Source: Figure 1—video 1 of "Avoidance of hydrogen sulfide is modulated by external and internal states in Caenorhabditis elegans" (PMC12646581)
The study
The authors film groups of adult worms while the gas around them is switched to one containing H2S, track their movement, and compare wild-type worms with mutants and with worms kept under different conditions.

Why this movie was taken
It is the basic recording for the wild-type laboratory strain N2. In this assay, 25-30 day-1 adult hermaphrodites are placed on a plate seeded with OP50 bacteria (the border of the lawn is removed) and sealed in a microfluidic chamber with gas flowing at 3 ml/min. Single greyscale view through a stereomicroscope; no fluorescent marker. Gas: 7% O2 for 2 min, then 150 ppm H2S in 7% O2 for 11 min, then 7% O2 again. The original lasts 16 min, captured at 2 frames per second; the clip plays 8 times faster, so H2S starts at 15 s of playback (2 min real time) and should end near 97 s (13 min). The caption says the H2S segment is highlighted. No scale is given, and the ladder-like pattern at the left is not identified.

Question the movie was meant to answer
Does the worms' movement (speed, turning, reversing) differ between the gas conditions, and if so, how and when?

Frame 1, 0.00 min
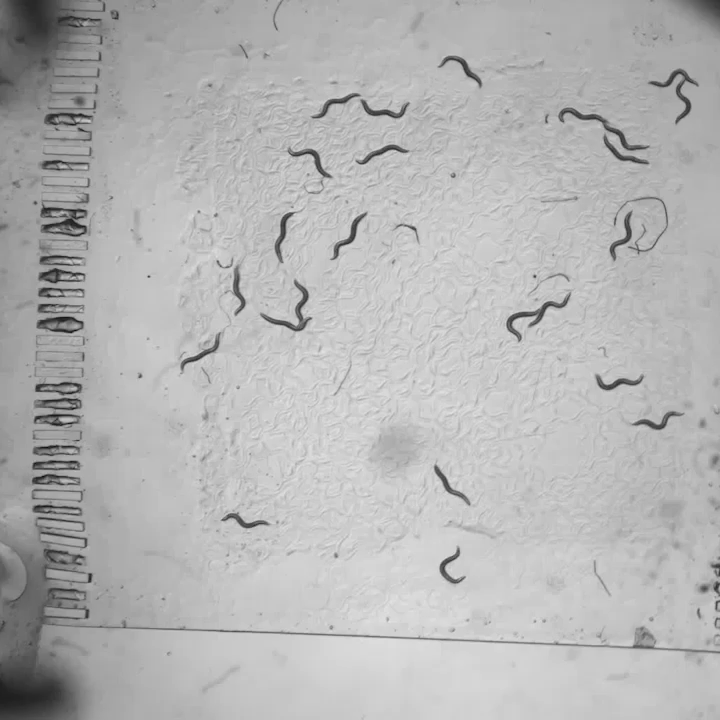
The animals are day-1 adult N2 hermaphrodites, which crawl on their sides by passing dorsoventral bends along the body: motor neurons contract muscle on one side while relaxing the other, and command interneurons choose between forward and backward drive. On food, well-fed N2 are known to alternate slow dwelling with occasional roaming, and their highly active NPR-1 receptor dampens responses to oxygen and their tendency to clump. Seven percent O2 lies within the range worms generally prefer, so this should be a calm baseline.

The coming gas switch probes how this circuit handles H2S, which at high doses blocks mitochondrial cytochrome c oxidase. Worms could respond quickly through sensory neurons, more slowly through failing energy metabolism and induced detoxification, or through both in succession; the timing of changes in speed, turning and reversal should help separate these.

H2S has not yet arrived. About two dozen worms are scattered over and around the OP50 lawn, most in shallow S-shaped crawling postures, one near the lower margin bent into a C. A few touch or overlap, but no large clump has formed. Dense sinuous grooves across the lawn record earlier foraging. Current speed and direction cannot be read from one still frame.

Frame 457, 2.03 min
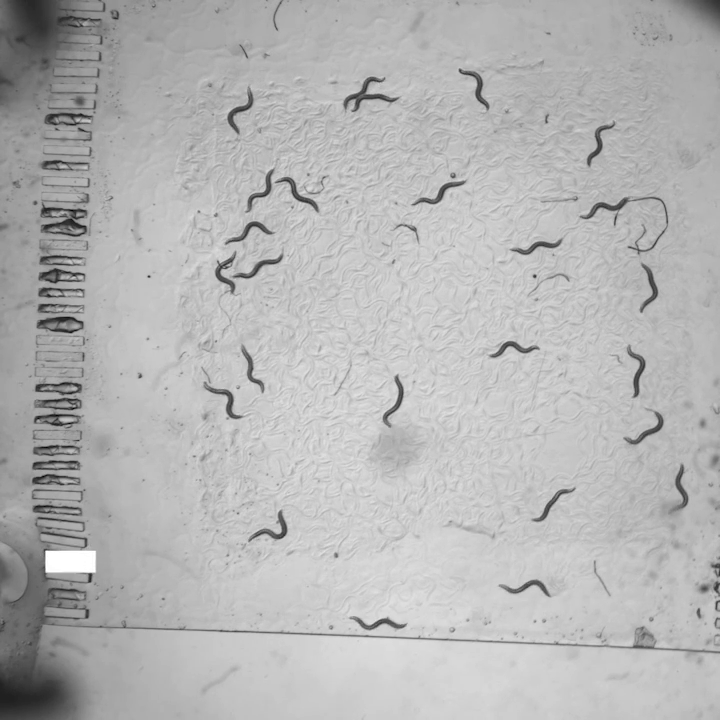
The worms spent this interval in slow, mostly local foraging on food, the baseline against which H2S will be judged. Typical crawling was only about 0.04–0.05 body lengths per second, and in about half of all 8 s steps a worm moved less than a quarter of its length, as expected of dwelling: along the left side of the lawn, several stayed within a fraction of a body length over the last 40 s, probably feeding, though pharyngeal pumping is not visible. Others crossed more than a body length in 20 s, and a few reached the lawn's outskirts. Command circuits therefore seem to set each worm's drive individually, with no synchronized burst or arrest.

Deep turns were rare, about one tight coil per worm every 8 min. The C-shaped animal opened, folded again, then straightened and moved on, consistent with an omega turn, a deep bend that reorients the body. Small contact groups formed and loosened within tens of seconds, as expected when NPR-1 signalling limits aggregation.

The H2S marker has just appeared, but the postures remain ordinary crawling waves. Gas must still fill the chamber and reach the tissues, so these positions mostly reflect pre-exposure behaviour.

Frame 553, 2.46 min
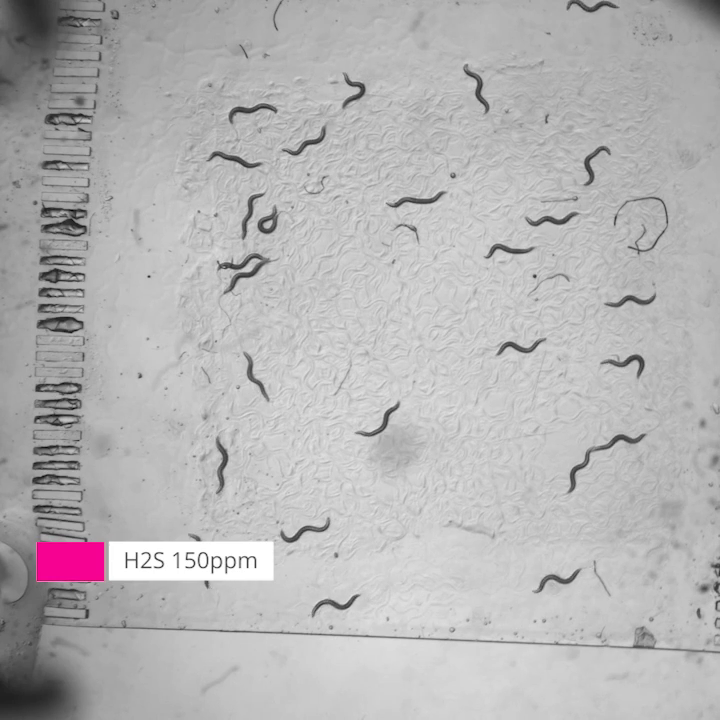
During the first half-minute of nominal H2S flow, the population keeps its slow foraging state: worms still crawl at about 0.04 body lengths per second, with no collective burst or arrest. A few reorient, probably as head and body muscles on one side contract strongly to steer them away from their previous heading. One at the lawn's lower left folded into a hairpin by 2.17 min and then straightened. Another near the lower margin held a C for about 10 s before recovering its crawling wave, and by 2.46 min one on the left is coiled and one at the right edge is hooked.

Only one of these closes into a tight coil, which is no more than the pre-exposure rate predicts, so ordinary edge-of-lawn turning explains them as well as an early sensory response does.

Speed remains individual: one worm travelled more than two body lengths inward from the right edge, while others barely moved. The lack of an immediate response could mean that gas delivery to the worms is incomplete or that the response itself is slow; unchanged crawling argues against immediate energetic failure.

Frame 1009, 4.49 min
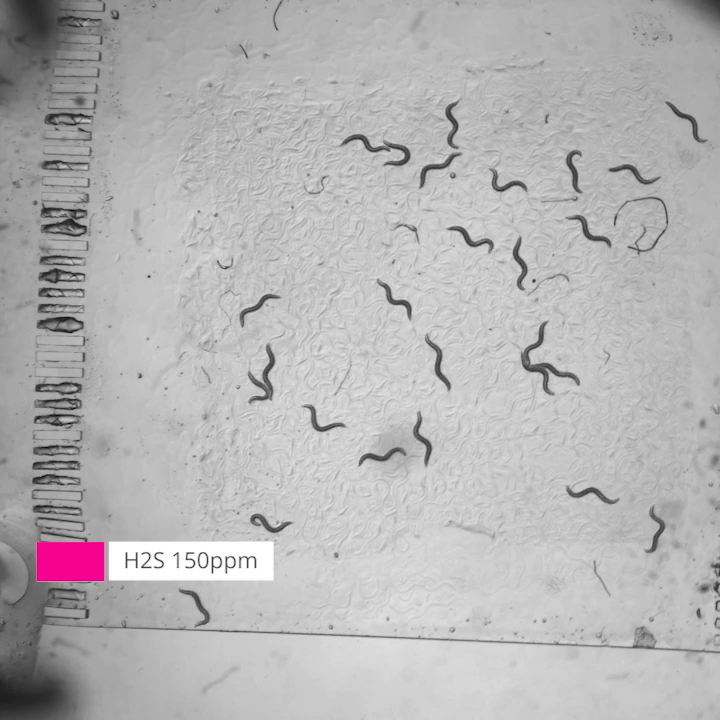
H2S now begins to shift the population from local feeding toward search, with turning rising before most of the gain in speed. Tight coils become about five times as frequent between 3 and 4 min as before exposure, while crawling has reached only about 0.06 body lengths per second; speed then climbs to about 0.12 by 4.4 min, two to three times baseline. This order fits sensory or command circuits first interrupting runs to reorient, then raising forward drive. With gas filling the whole chamber, turns redirect animals without providing escape.

The coils appear in different places, including a closed ring on the right near 3.9 min and a loop at the lower left at 4.49 min, and are probably omega turns. At about 4.2 min at least two worms advance and then back along the same track, so reversals occur too. The upper-left feeding area empties between about 3.1 and 4.5 min as worms cross the middle of the lawn.

Recruitment is uneven: one worm on the left and another right of centre stay nearly in place until at least 4.15 min, so individual history or feeding state may set the threshold. Contacts form and separate without lasting clumps.

Crawling waves and strong bends persist, so muscle still has adequate energy. That favours signalling over energetic collapse, though mild mitochondrial stress could itself be the cue.

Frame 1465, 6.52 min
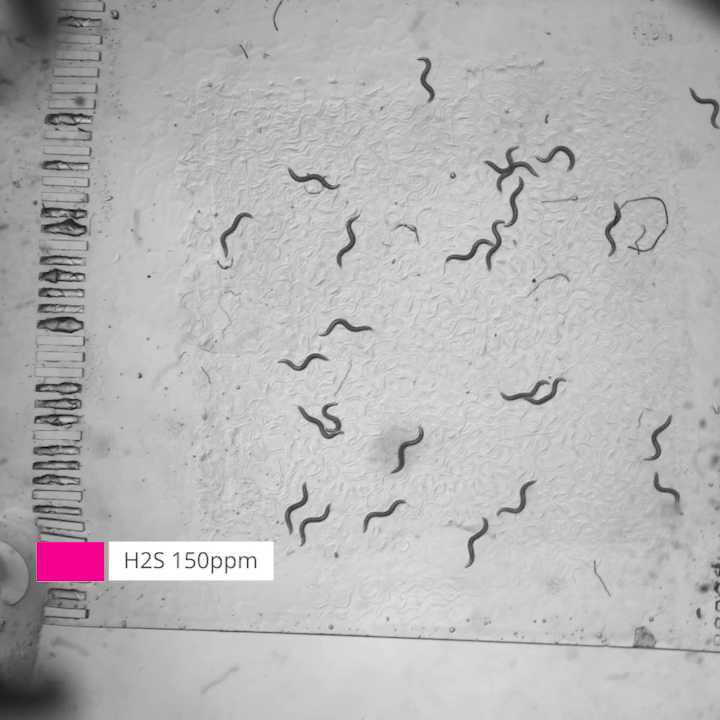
The worms now enter, as a population, a fast search state. Typical speed reaches about 0.16 body lengths per second by 4.7 min, three to four times baseline, and then levels off, and only about one animal in ten is nearly still at any moment. Such broad recruitment within about two and a half minutes of the marker is hard to explain by chance roaming bouts, so it strengthens the case for an H2S-evoked avoidance drive.

This is not ordinary roaming, which on food combines high speed with few reversals and turns [PMC10752585]. Here tight coils accompany the travel, at roughly one per worm per minute: about four worms are ringed at once near 5.02 min, with others hooked, and several again near 5.84 min. One worm backs along its own track near 5.2 min. H2S therefore seems to raise forward drive and reorientation together, as an animal would need to search for a way out. Most animals remain on or near the lawn, and contacts dissolve quickly.

The motor circuit and muscle sustain vigorous crawling after 4.5 min of nominal exposure, so respiratory failure is not limiting movement. Ciliated sensory neurons or an early mitochondrial stress signal could be holding command circuits in this state; the movie cannot distinguish them.

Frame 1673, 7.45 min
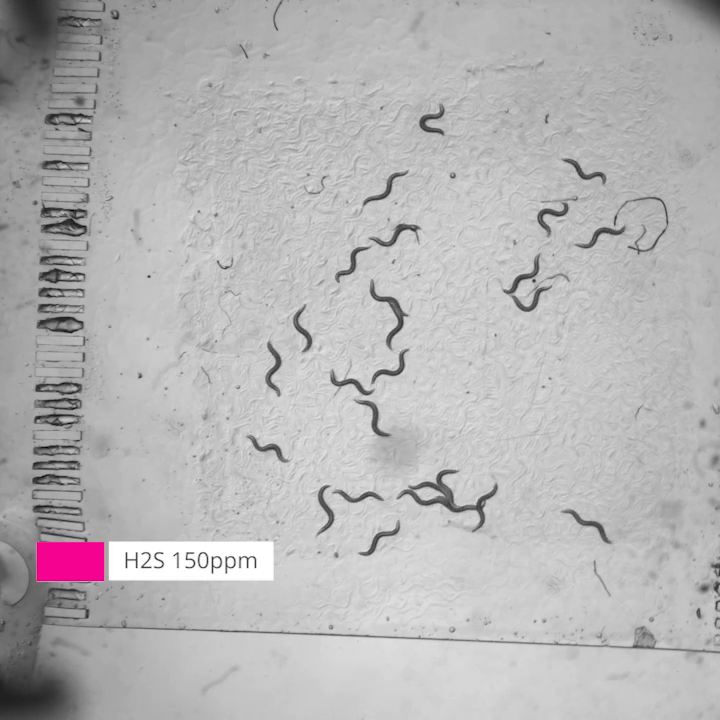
The H2S-evoked search state persists without a visible sign of adaptation or exhaustion. Nearly every worm shifts position within each 10 s step, often by a body length or more, so motor neurons and body-wall muscle still have enough ATP after almost 5.5 min of nominal exposure.

Command circuits keep interrupting these runs with sharp turns. Near 6.98 min, two animals are closed into loops, toward the right edge and below the lawn, while another is hairpinned at the lower left; a further loop appears on the left at 7.14 min. These are probably omega turns, and their persistence shows that the turning that began before the speed plateau was not a single pulse.

Several worms occupy the right side around 6.8–7.0 min, but by 7.45 min most are back over the middle and left of the lawn. Turning at the edge, guided by food cues, may retain them despite the avoidance drive. Knots of about four or five worms form and disperse within 10–20 s, consistent with crossing paths rather than aggregation.

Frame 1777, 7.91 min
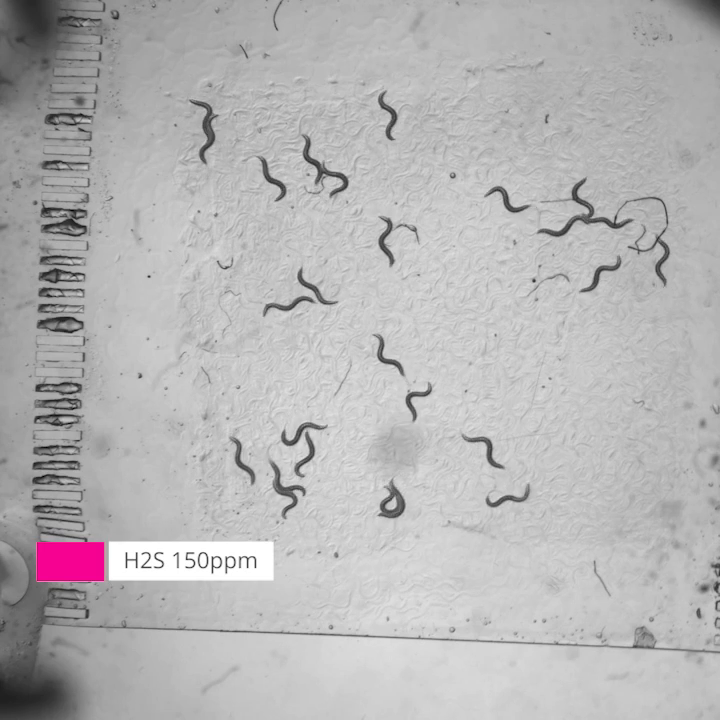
The H2S-evoked search state holds at a plateau, with command circuits alternating runs and sharp turns. Almost every worm changes position within each 5 s step, many by roughly half a body length or more. Muscle therefore still powers fast crawling after nearly 6 min of nominal exposure.

The turns stay scattered in time and place. Loops close on the right at 7.52 min, at the upper lawn at 7.60 min and at the lower left at 7.68 min, while one worm below the lawn centre goes from a hook to a ring between 7.84 and 7.91 min. Head and neck motor neurons such as SMD and RIV, known to shape omega turns, are probably engaged independently in each animal.

The lower knot separates within 10 s, and several worms recolonize the upper left. The earlier emptying there therefore reflects mobility rather than lasting avoidance of that site. Transcriptional detoxification through HIF-1 probably needs longer, so the absence of visible adaptation is unsurprising.

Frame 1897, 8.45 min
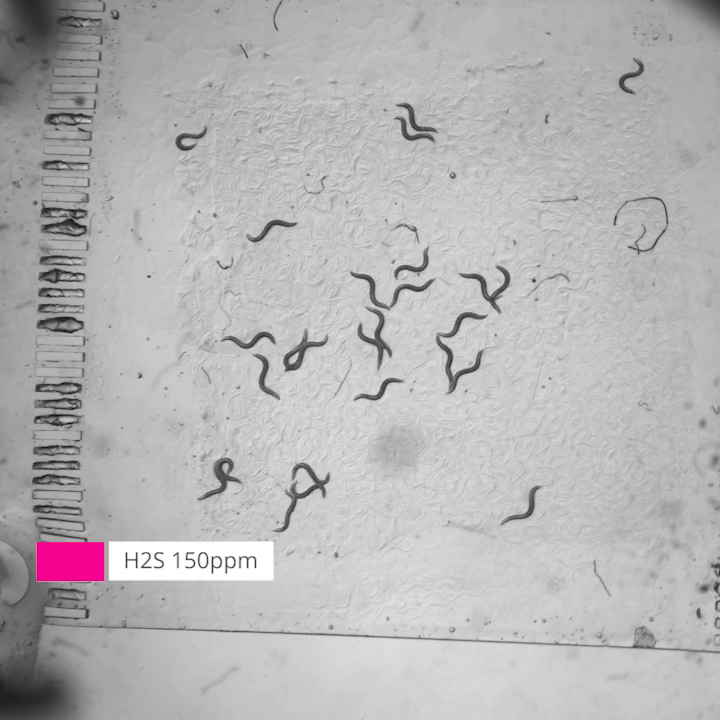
The H2S-evoked search state continues in most worms, but motor output is becoming less uniform, with a few animals pausing. The knot of about four worms at the upper right of the lawn comes apart within roughly 5–10 s, and most of the population keeps travelling. By 8.45 min more than half the animals are spread over the lawn centre, many close or crossing without packing into a clump, so this is probably traffic among food-retained roamers rather than aggregation.

By contrast, one worm at the upper-left lawn edge stays ringed, then hooked, in one place from about 8.1 to 8.45 min, longer than a typical omega turn lasts. Another, off the upper-right lawn, changes its bend but barely moves over the same period. Their command circuits may be switching repeatedly between forward and backward drive, or their energy supply may be starting to falter. Two worms after six minutes of exposure could also be chance, and their neighbours still crawl vigorously, so a population-wide decline is not yet evident.

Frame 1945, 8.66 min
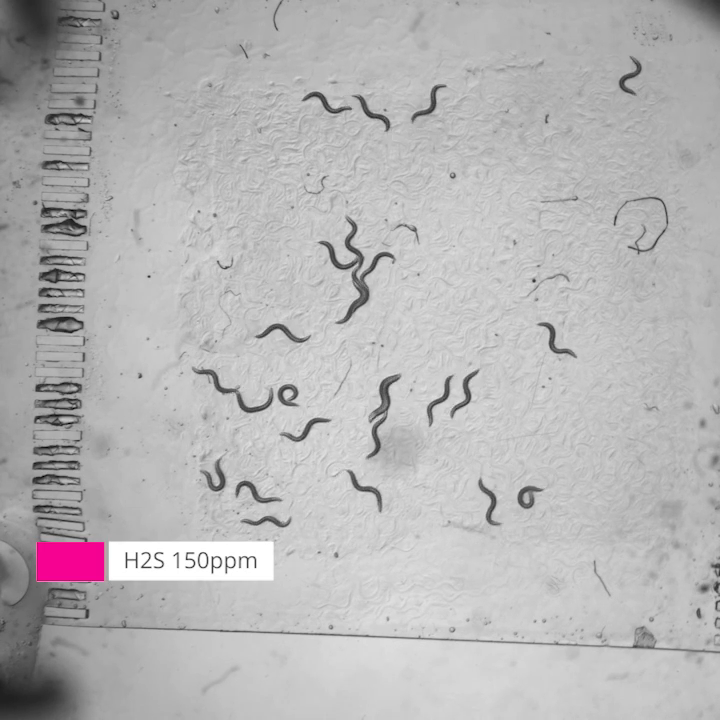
The pause suggested earlier now looks like a behavioural switch rather than energetic failure in at least one animal. The worm that had been ringed at the upper-left lawn edge unfolds within about 2 s, then crawls two to three body lengths along the top of the lawn by 8.66 min. The worm off the upper-right lawn still goes nowhere, but its body shifts slightly back and forth as it bends, which fits alternating forward and backward drive, perhaps dwelling away from food.

Elsewhere, command circuits still alternate runs with deep turns. Two neighbours below the lawn centre coil at nearly the same time, around 8.52–8.55 min, and open by 8.59 min. These brief coils are the 2–4 s folds expected of omega turns; contact between the two may have prompted them. Four worms gather at the centre and are still touching at 8.66 min, too brief to call aggregation. After more than 6.5 min of nominal H2S, avoidance continues without a collective slowdown.

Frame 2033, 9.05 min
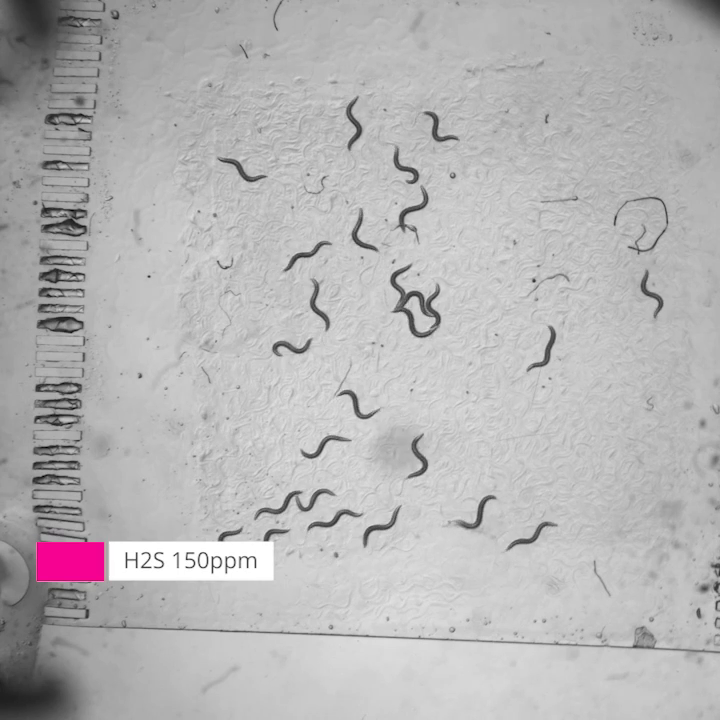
The H2S-evoked search state continues, and the second pause noted earlier proves reversible. The worm off the upper-right lawn leaves its spot and crawls about four body lengths down the right side by 9.05 min, so its muscle had not run out of energy. Another worm, right of the lawn centre, holds its place for the whole 23 s while its bends shift, perhaps alternating forward and backward drive, though reversals are not resolved.

Command circuits elsewhere still insert brief turns: the rings at the left and lower right open within about 4 s, and another closes at the lower right near 8.86 min and opens by 8.92 min. The central group loosens by 8.86 min, then partly re-forms with some worms entwined. The lower-left knot persists for about 15 s before separating into individual crawlers. Repeated encounters among food-retained worms explain this better than stable aggregation.

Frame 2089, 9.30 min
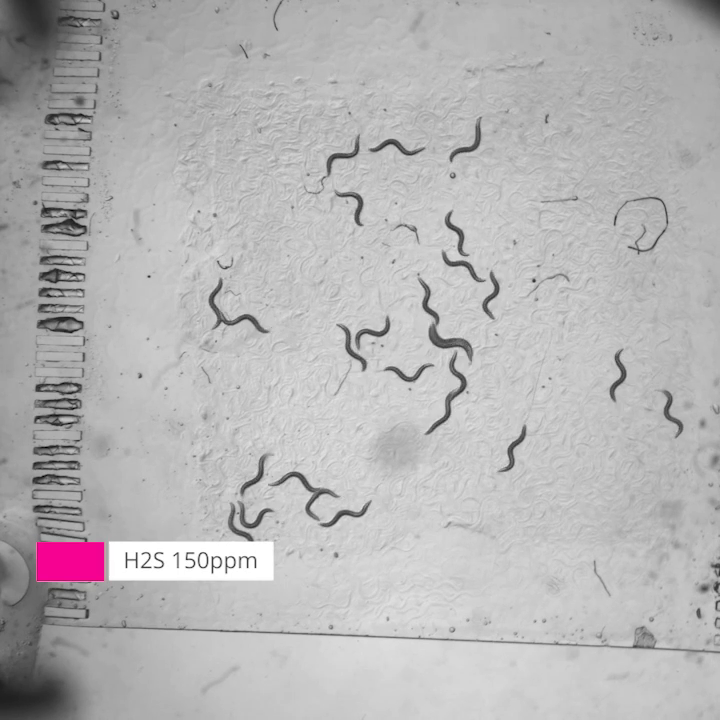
The search state continues after about 7 min of nominal H2S, and the pausing animal right of the lawn centre probably shows a third reversible stop: it now crawls roughly two body lengths in 15 s. A neighbour at the right edge hardly advances from 9.09 to 9.18 min, then resumes. Brief interruptions of forward drive explain this better than failing ATP supply.

Turning circuits remain active: one worm below the centre stays ringed at 9.14 and 9.18 min, opens to a U and crawls off by 9.26 min, while another at the upper lawn loops and straightens by 9.30 min. These are probably omega turns.

The central worms behave less like simple passing traffic than I suggested. Two or three stay pressed side by side throughout, bending together as their bundle reshapes, probably because touch and surface-film adhesion align their crawling waves. Other contacts, such as the upper-left pair, part within seconds, so the population is still not aggregating.

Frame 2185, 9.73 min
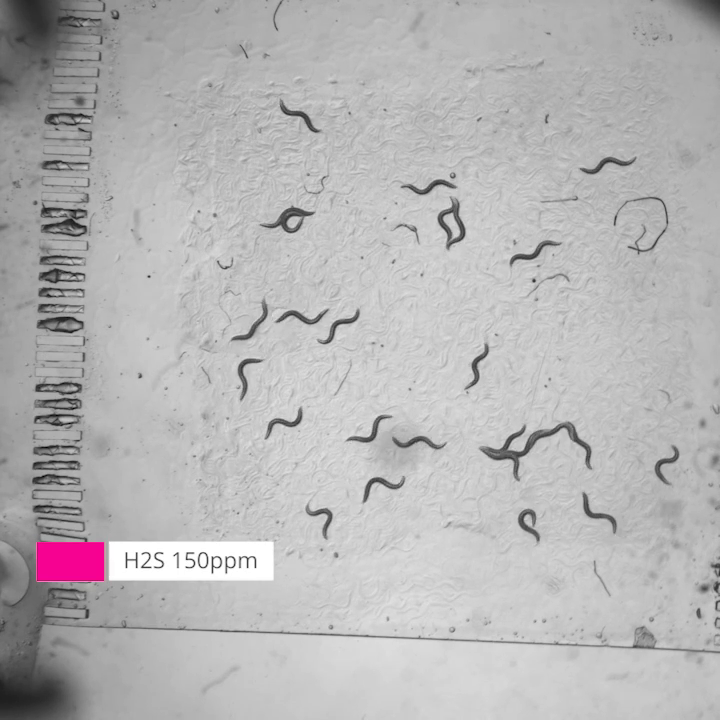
The H2S-evoked search state continues after about 7.7 min of nominal exposure. Command and motor circuits still drive most worms roughly half a body length or more every 4 s, so muscle energy supply still shows no general failure.

The central bundle tightens to about four or five worms at 9.37 min, then splits by 9.44 min. One pair probably leaves it together, crawling side by side toward the upper lawn before bowing apart by 9.73 min. This supports mechanical alignment by touch and surface film rather than stable aggregation. The lower-left group has also dispersed by 9.66 min, while a new tangle forms at the lower right.

Turning circuits remain active: one worm below the centre rings at 9.51 min and opens by 9.59 min, and another at the lower left goes from ring to U by 9.66 min, both probably omega turns. The right-edge worm moves down, then shifts back by most of a body length at the end, perhaps a reversal, though its head cannot be identified.

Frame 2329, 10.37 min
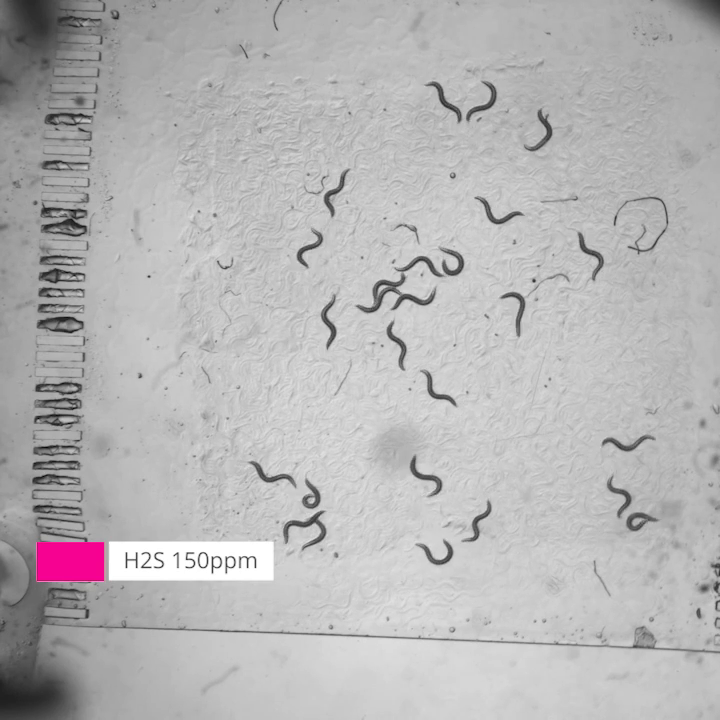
After almost 8.4 min of nominal exposure, the worms still show the H2S-evoked search state, with no clear adaptation or exhaustion. Most occupy new positions every 6 s, so body-wall muscle is still meeting the demands of fast crawling. If sulfide oxidation or HIF-1-driven detoxification has begun, it is not yet enough to quiet the avoidance drive visibly.

The possible reversal at the right edge now has a fitting sequel: the worm there coils at 9.84 min and appears open by 9.94 min with little net travel. This is probably a reversal-omega sequence, in which backward command activity gives way to a deep reorienting bend. Brief rings elsewhere, including one at the upper left and one right of centre at 10.26 min, show that turning remains widespread.

The lower-right tangle opens into a chain by 9.84 min. Central contacts form around 9.94–10.05 min, disperse by 10.16 min, and re-form by 10.37 min, again favouring repeated encounters over aggregation.

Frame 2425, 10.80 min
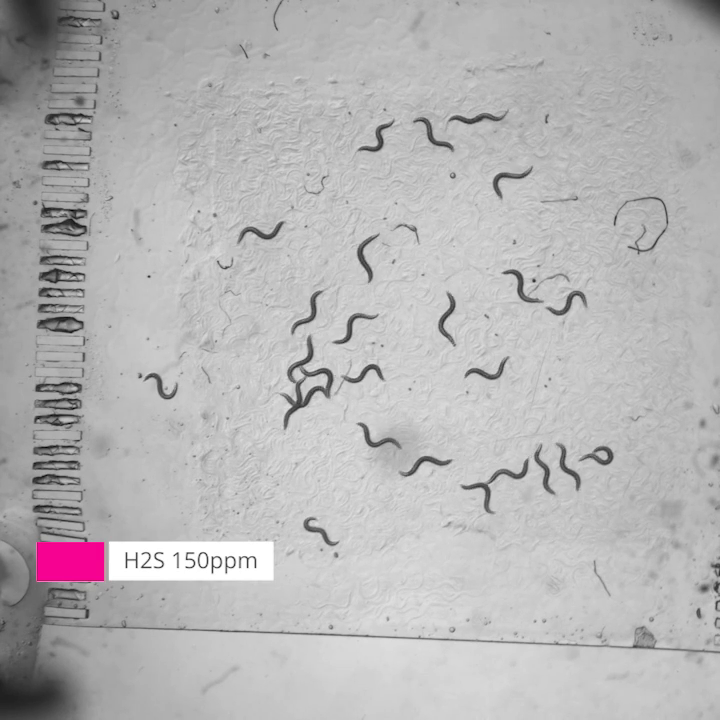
After almost 8.8 min of nominal exposure, the worms maintain the H2S-evoked search state, with command circuits still favouring long forward runs. One animal can be followed from the upper-left lawn along a smooth path to just beyond its left margin, covering about four body lengths in 26 s. If it is a typical 1 mm adult, that is roughly 0.15 mm/s, within the roaming range and hard to reconcile with failing muscle ATP.

Turning remains active toward the lawn margins. At the lower right, rings appear at 10.51 and 10.65 min and open by the next views, and several worms there then move inward. This fits reorientation that keeps searching animals near food, though that one animal crossed the left margin shows the restraint is incomplete.

The central knot thins by 10.51 min and disperses by 10.58 min, while another forms at the left and changes shape through 10.80 min, again favouring transient contact over stable aggregation.

